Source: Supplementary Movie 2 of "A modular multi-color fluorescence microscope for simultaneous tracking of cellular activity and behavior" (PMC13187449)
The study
The authors build a low-cost fluorescence microscope from commercial parts. A motorized stage moves the camera and illumination to follow a small animal while the sample stays still. Their GlowTracker software controls it.

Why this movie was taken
It is a screen recording of the software during dual-colour tracking. The folder name points to the vinegar assay: one unrestrained Drosophila larva (second instar per the methods) on a 15 cm agarose plate with a vinegar drop. Genotype MEF2-Gal4, UAS-mGerry: muscles express GCaMP6m (brighter when calcium rises) fused to mCherry (reference). The centre panel, "Dual Color: Merged", overlays both channels; its colour code is not stated, but looks red and green. Stage controls and camera settings are at left, settings and hardware status at right, stage position (mm), frame counter, buffer and tracking checkbox below. 1× magnification, 20 ms exposure, 19.6 frames per second; the display is refreshed at about 15 fps. Recordings in this assay last 5 min; no clock or scale bar is visible.

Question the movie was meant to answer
What does the interface show during dual-colour tracking, and how do the larva's image and the stage position change over time?

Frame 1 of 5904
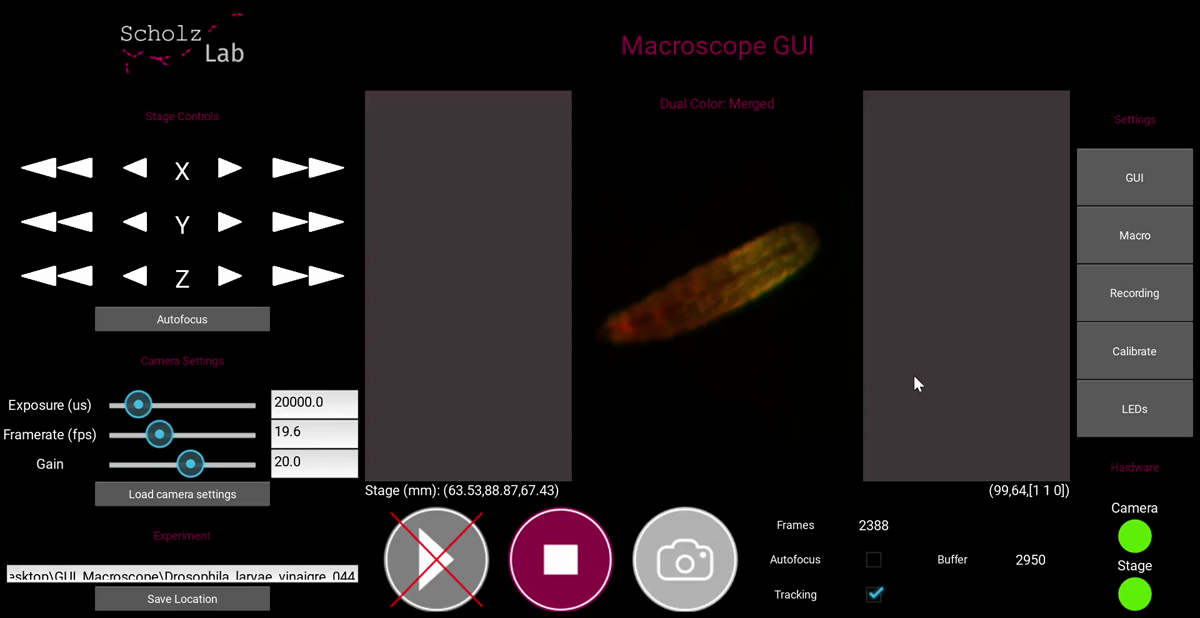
The body-wall muscles of a Drosophila larva form a repeated set in each segment, driven by motor neurons of the ventral nerve cord. In forward crawling, as known from other work, contraction travels from tail to head: motor neuron firing depolarises each muscle, calcium enters and is released from internal stores, and the segment shortens. MEF2-Gal4 places GCaMP6m fused to mCherry in these muscles, so GCaMP relative to mCherry reports calcium while mCherry corrects for movement, thickness and expression. The assay asks how muscle activity and path relate as a freely moving larva explores a plate with a vinegar odour source.

Here the larva lies extended and nearly straight, with lengthwise streaks that fit body-wall muscle bands. If the merge follows the usual channel assignment, GCaMP is relatively stronger in the blunt half, while mCherry dominates the tapered end. The tapered end is probably the head. The bright posterior zone has a fairly sharp front edge, which fits calcium in posterior segments early in a forward wave; but the empty background carries the same tilt between channels, so part of the head-to-tail difference is uneven illumination or detection, and one frame cannot show propagation. Tracking is on, with the stage at (63.53, 88.87) mm. At counter 2388, roughly two minutes of acquisition have passed if it counts recorded frames, so behaviour is already under way.

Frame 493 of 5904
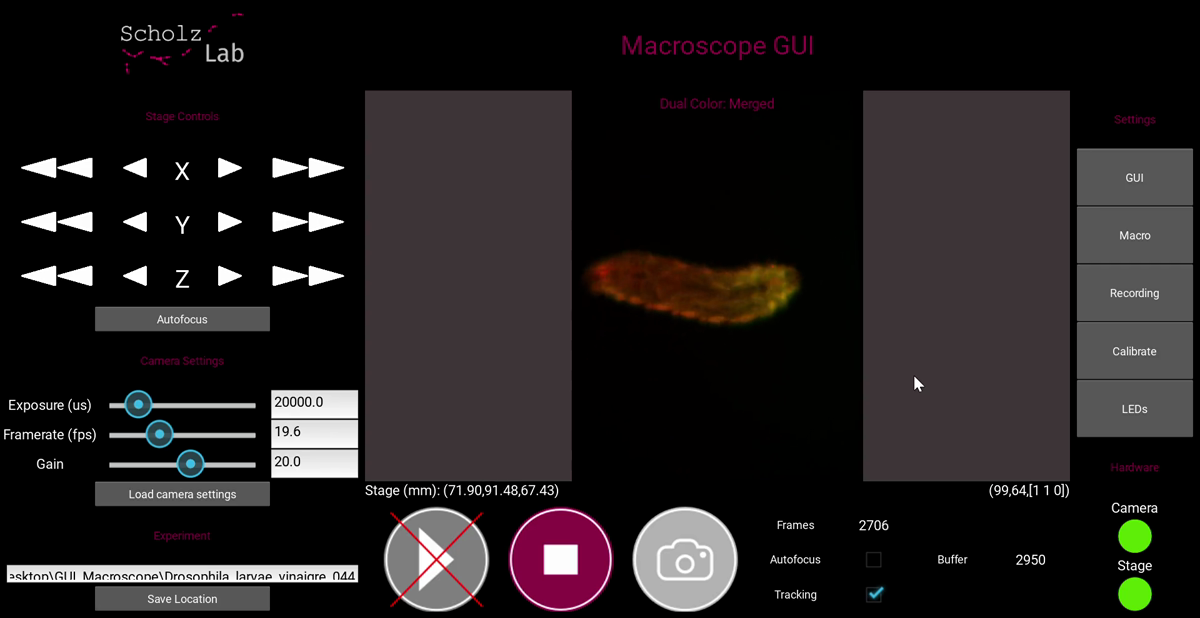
The larva is crawling in a sustained run and then turning. The stage followed it along about 8.9 mm of almost straight path in 318 counted frames, about 16 s at 19.6 fps, or roughly 0.55 mm/s. The path then curves and progress drops to about 0.4 mm/s as the tapered end swings across and the body bends into a shallow S. The tapered end leads the path, so it is the head. Such bends probably come from stronger contraction on one side, with anterior segments leading the reorientation. Slowing to sample a new heading is typical of larval navigation, but the vinegar's position is unseen, so this cannot be called attraction.

Peristalsis drives the run and can be followed directly. A GCaMP-rich band spanning both sides starts near the tail, moves through mid-body and reaches just behind the head within about 0.7–1 s, and a new one starts roughly 0.7 times per second, so each wave carries the animal about 0.8 mm. The spacing between waves lengthens to about 2 s as the head first swings. The steady posterior excess that remains between waves is mostly the field's channel imbalance, not resting calcium. The lasting mCherry-channel spot in the tapered end fits head musculature or mouthparts.

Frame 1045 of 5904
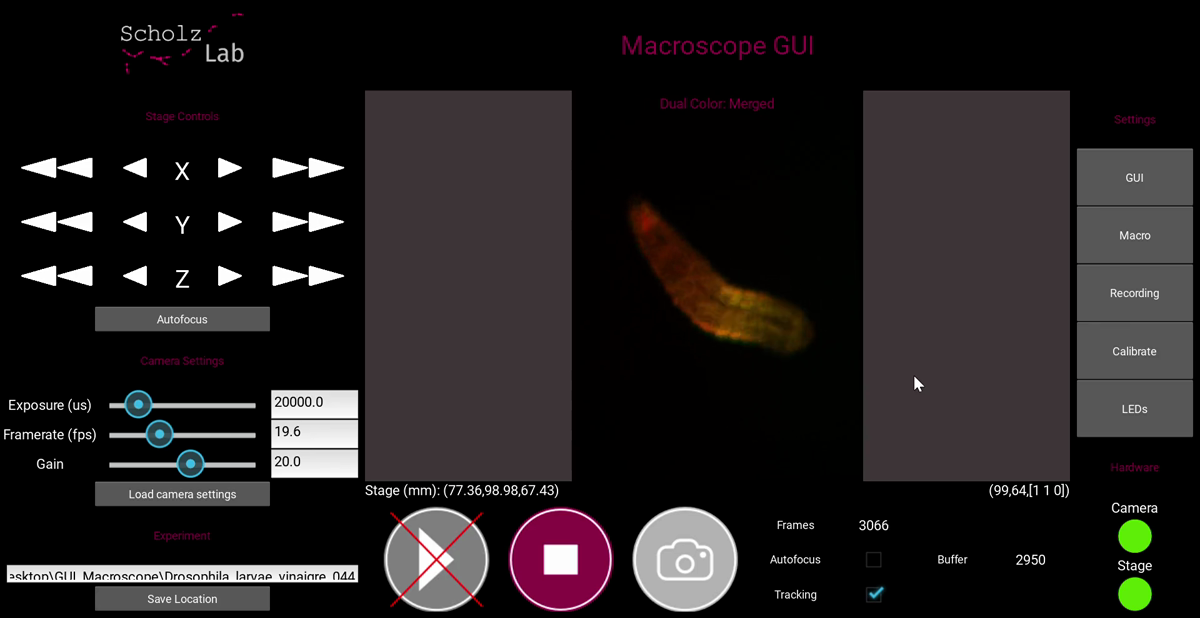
The larva keeps crawling while testing headings, advancing about 9.4 mm in 360 counted frames (about 18 s, 0.5 mm/s). Progress falls from about 0.6 to 0.4 mm/s as the head swings to one side, then recovers once the body straightens. The larva finally bends sharply to the opposite side and its path begins to veer. The first swing was probably a head cast it did not follow, and the last the start of a turn; the odour's role remains untestable.

GCaMP bands continue to pass from tail to head across both flanks, about 0.7 per second while the body is straight. Around each bend the next wave is delayed, to 2.0–2.7 s after the previous one, so the slowing comes largely from a gap between waves. In other work too, larvae change speed mostly by changing the time between waves (PMC10409504). As the final bend forms, GCaMP relative to mCherry is about 15–20% higher on the inner flank for roughly a second, and the difference has gone by the time the next wave crosses mid-body. This fits brief one-sided contraction of anterior segments starting the bend, although folding tissue also brightens both channels.

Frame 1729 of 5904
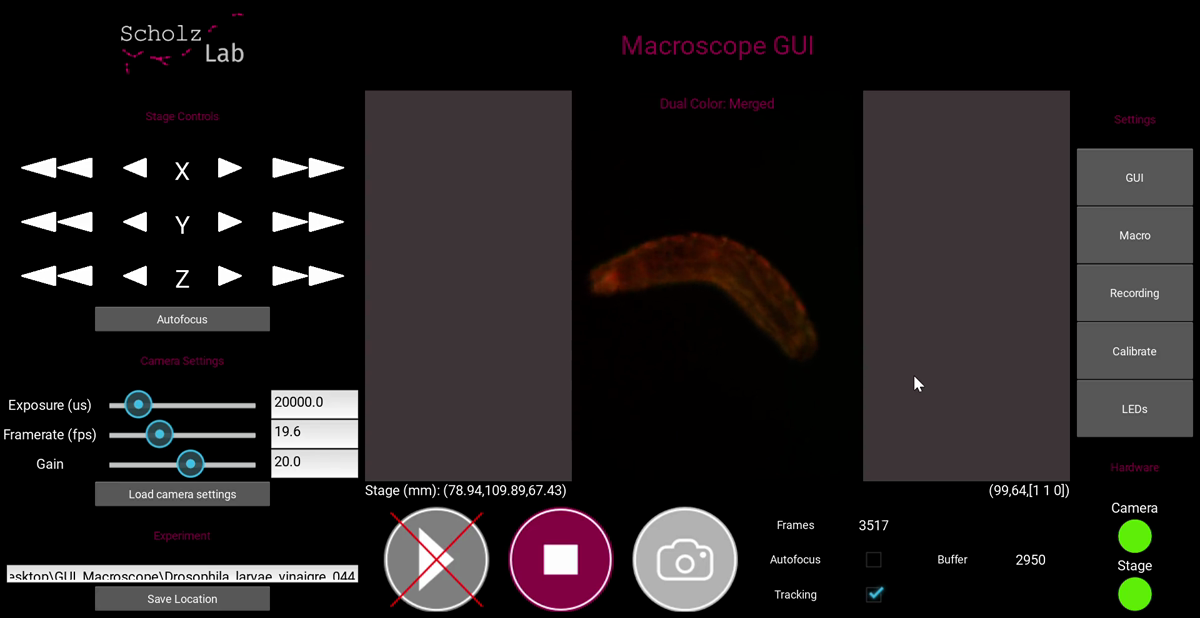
The larva completes its turn, runs straight, then nearly stops to bend the other way. It covers about 11 mm in 451 counted frames (23 s). Progress rises from roughly 0.36 to a steady 0.63 mm/s once the body straightens, then falls to 0.43 and 0.23 mm/s as the head swings across. The stage path, now almost along one axis, supports my earlier reading of the last bend as a turn. Whether this new bend becomes another turn is not yet visible.

During the straight run GCaMP bands sweep from tail to head about 0.75 times per second. As the larva slows, the waves become rarer, about 2.3 s apart, and the last one reaches the head just as the bend begins; none follows while the bend is held. Peristalsis therefore pauses at the end of a completed wave, and anterior segments reorient in the gap. GCaMP relative to mCherry is then about 20% higher on the concave side than on the outer side, even after allowing for a fixed offset between the channels. This fits the asymmetric contraction of anterior segments described for head sweeps in other work (PMC3156121).

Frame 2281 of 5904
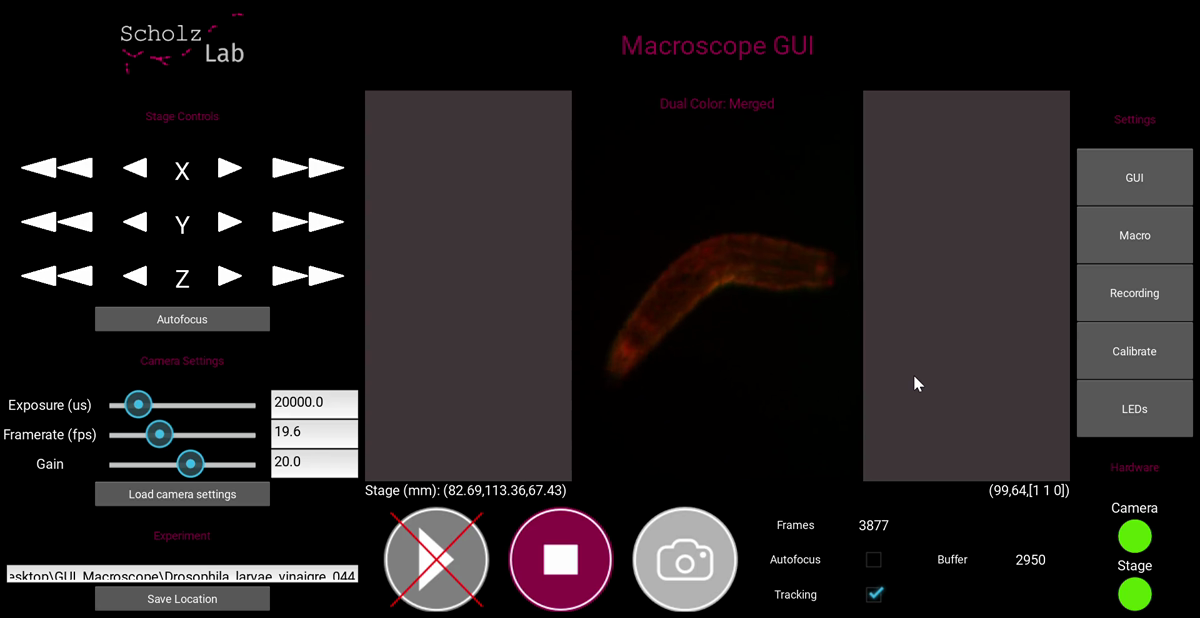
The larva completes its turn, crawls more slowly on the new heading, then swings its head to one side and sharply back to the other. The bend left open in my last note became a turn: the tail came into line and the path ran diagonally. The larva covers about 6.2 mm in 360 counted frames (18 s), at 0.3–0.4 mm/s. The final bend drops progress to 0.21 mm/s and partly reverses the stage along one axis, most simply because the tracked body centre follows the anterior swing; backward crawling is not evident.

The slow pace goes with infrequent peristalsis: about seven GCaMP bands pass from tail to head, 1.7–3.3 s apart, and none follows in the last 4 s, while the head is casting. Between the two swings the anterior withdraws into a short, nearly straight body and GCaMP rises relative to mCherry on both sides of the head end. Within about 0.3–0.7 s the head hooks to the new side, with GCaMP about 25–30% higher on the inner flank than the outer, fading as the anterior extends. This suggests bilateral shortening followed by one-sided contraction, although squeezed tissue brightens both channels. The straight run shows little difference between flanks, so a fixed channel offset does not explain the hook.

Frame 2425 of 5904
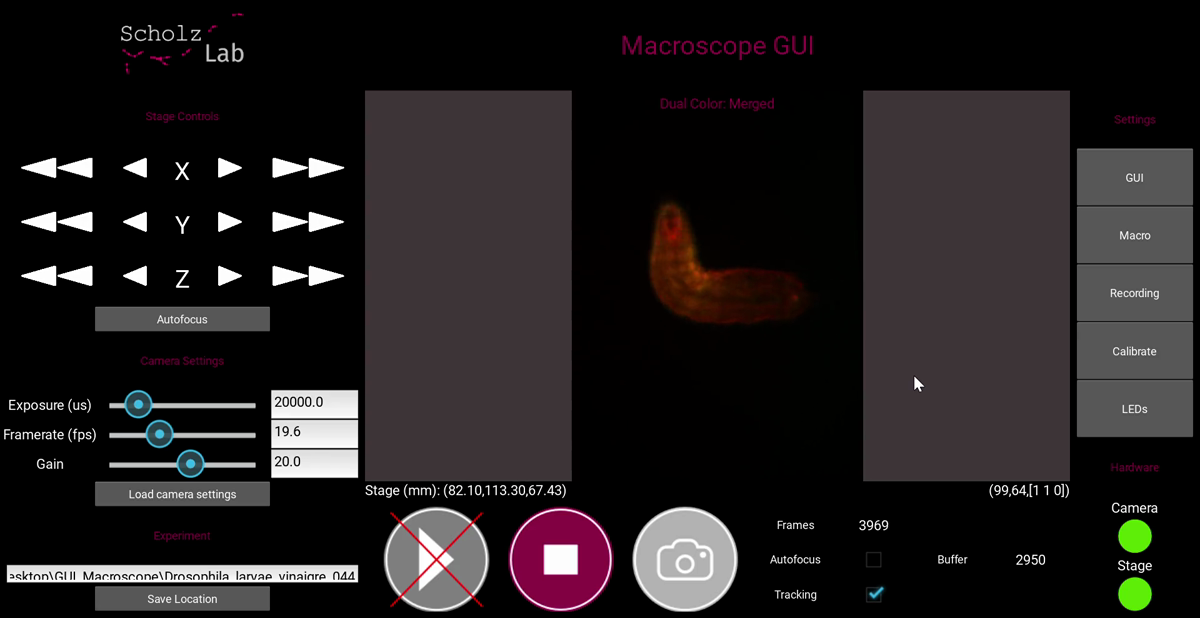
The larva has stopped forward travel and is casting its head to both sides, presumably comparing sensory input before choosing a direction. Over 92 counted frames (about 4.7 s) the stage moves back and forth, ending only 0.6 mm away, while the posterior keeps nearly the same orientation. The anterior hooks inward, then draws in as the body becomes short and straight, and within about 1.4 s of the hook it extends into a near right-angle bend to the opposite side.

GCaMP rises relative to mCherry on the inner flank of the first hook, spreads across both sides of the shortened anterior, then is strongest inside the opposite bend. This fits one-sided contraction, bilateral shortening, then contraction of the other flank. Compressed tissue brightens both channels, but the shift toward GCaMP suggests a real calcium rise, and a fixed channel offset explains a side that switches with the bend poorly. No GCaMP band starts at the tail during these casts, so peristalsis stays off while the anterior moves. Whether the larva commits to this heading is not yet visible.

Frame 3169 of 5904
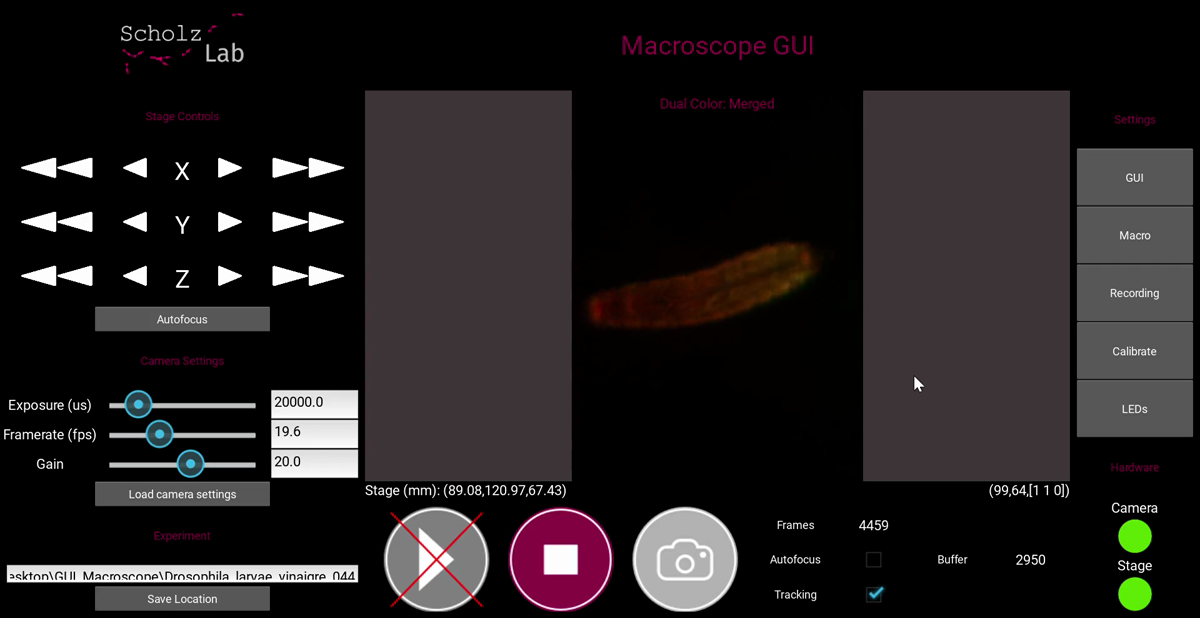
The larva commits to the side it had bent toward, then steers gradually back and settles into a fast run. It covers about 11 mm in 490 counted frames (25 s). It starts at only 0.21 mm/s while the tail still trails the bend, rises to about 0.4 mm/s as the body comes into line, dips to 0.35 mm/s, then runs at 0.61–0.65 mm/s. The stage path rotates by over 50° along the way. Such shallow steering during a run probably needs only slight left–right differences in segmental contraction. The odour's role remains untestable.

Peristalsis stays off for about the first 4 s, as the head reaches out and the bend opens. The first GCaMP band then starts near the tail and crosses the body to the head, and from there waves recur, about 1.7 s apart at first and close to 1 s apart in the fast part of the run. Counting the silent casts before it, roughly 13 s passed without a wave. Resumption at the tail and rising wave frequency explain the recovery of speed, in line with other work in which frequency sets speed more than stride length does (PMC10409504). Most of the remaining posterior bias is the uneven field.

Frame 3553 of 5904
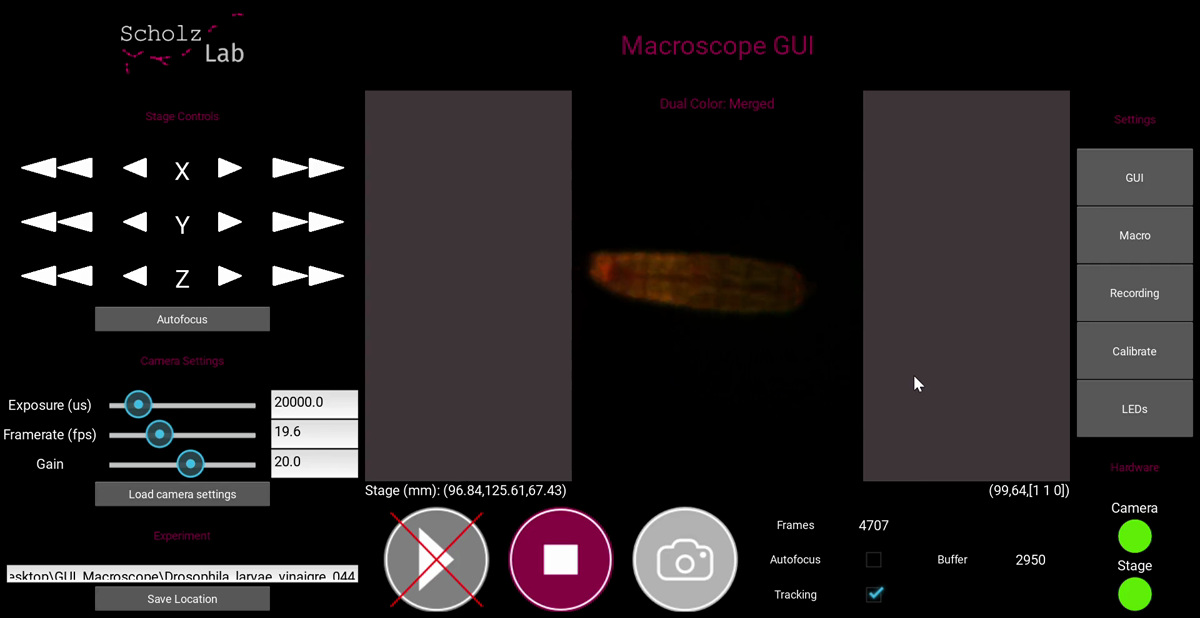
The larva makes another shallow course correction without stopping, then accelerates into the fastest run so far. It covers about 9.1 mm in 248 counted frames (12.7 s). Progress falls from roughly 0.6 to 0.5 mm/s as the anterior bends to one side, then rises to about 0.8–1.0 mm/s once the tail falls into line. The stage path turns by about 20–25° and the body axis rotates with it, so this bend became a real heading change.

The acceleration comes from more frequent peristalsis. GCaMP bands cross the body from tail to head about 0.75 times per second in the slower first half and about 1.2 times per second in the fast run, when a new band is already forming near the tail a few tenths of a second after the last one brightens just behind the head. The distance covered per wave stays near 0.7–0.8 mm. Other work likewise finds that crawling speed follows stride frequency more than stride length, mainly by shortening the pause between waves (PMC10409504). The anterior bands show that these are full-length waves. What raised the wave rate, including odour, remains unknown.

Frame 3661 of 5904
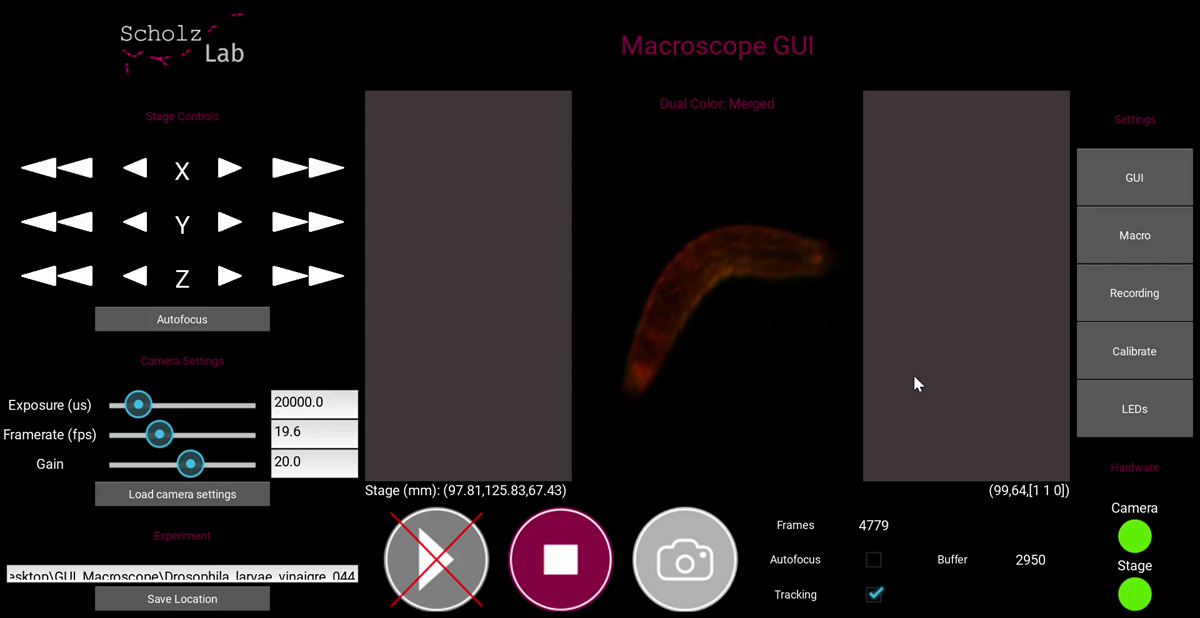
The larva ends its fast run and switches to reorienting. Over 72 counted frames (3.7 s), progress falls from about 0.9 to 0.1 mm/s as the head bends slightly to one side, swings a little to the other, then straightens. Within about 0.7 s the anterior bends through roughly a right angle toward the first side, then extends and opens the bend while the tail keeps its orientation. The stage's partial reversal fits the body centre following this swing, with no sign of backward crawling. Commitment to the new heading is not yet visible.

A GCaMP-rich band behind the head gives way to one in the posterior half, and that last wave runs forward to just behind the head within about 0.3 s. None starts behind it, so peristalsis pauses after a completed wave and not partway through one. During the sharp bend, GCaMP relative to mCherry rises along the inner flank, by roughly a quarter to a third, and eases as the bend opens, again supporting one-sided contraction, though compression contributes. The trigger, including odour, remains unknown.

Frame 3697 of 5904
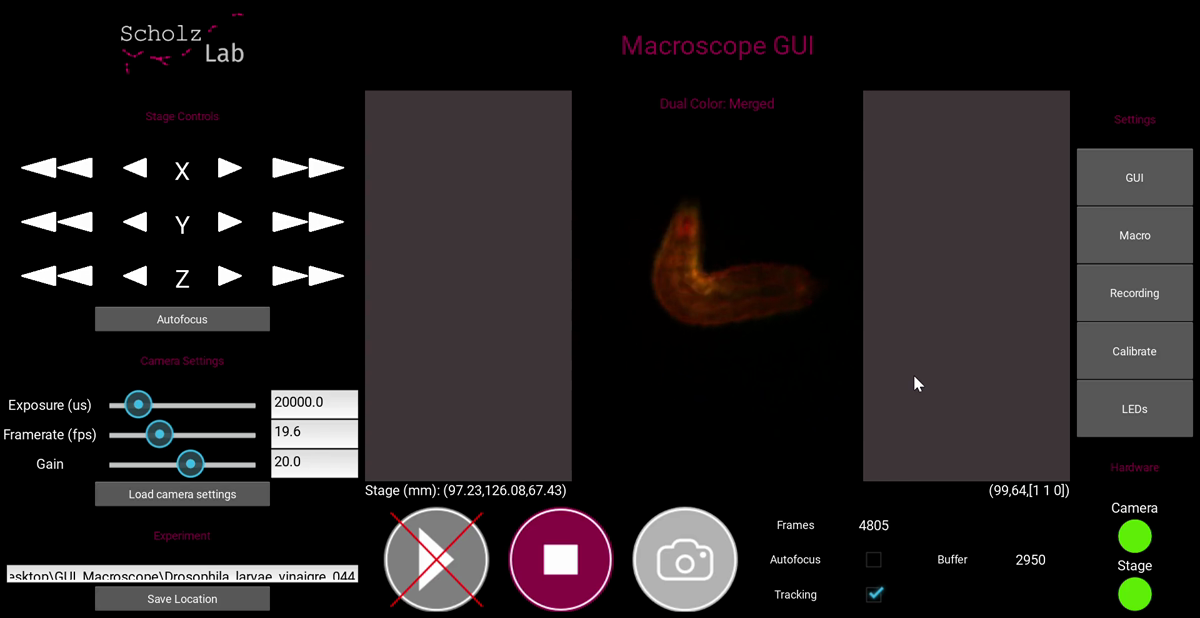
The larva abandons the heading it was testing and casts to the opposite side, so the right-angle bend in my last note was a head cast, not a turn. Within about 0.65 s the anterior draws back from its extended bend and becomes short, broad and nearly straight. By about 1 s it bends the other way, and by 1.3 s it reaches out roughly at right angles while the tail keeps its orientation. The stage's initial 0.8 mm/s shift therefore mostly follows the body centre, not crawling.

GCaMP rises relative to mCherry across both sides of the anterior as it withdraws, then concentrates on the new inner flank, while the outer flank stays mCherry-rich. Together with the earlier cast, this supports bilateral shortening followed by one-sided contraction; the switch of flank argues against a fixed channel offset, though compression brightens both channels. The head's re-extension while the inner flank stays GCaMP-rich probably reflects hydrostatic pressure pushing relaxed front segments outward. Commitment remains open.

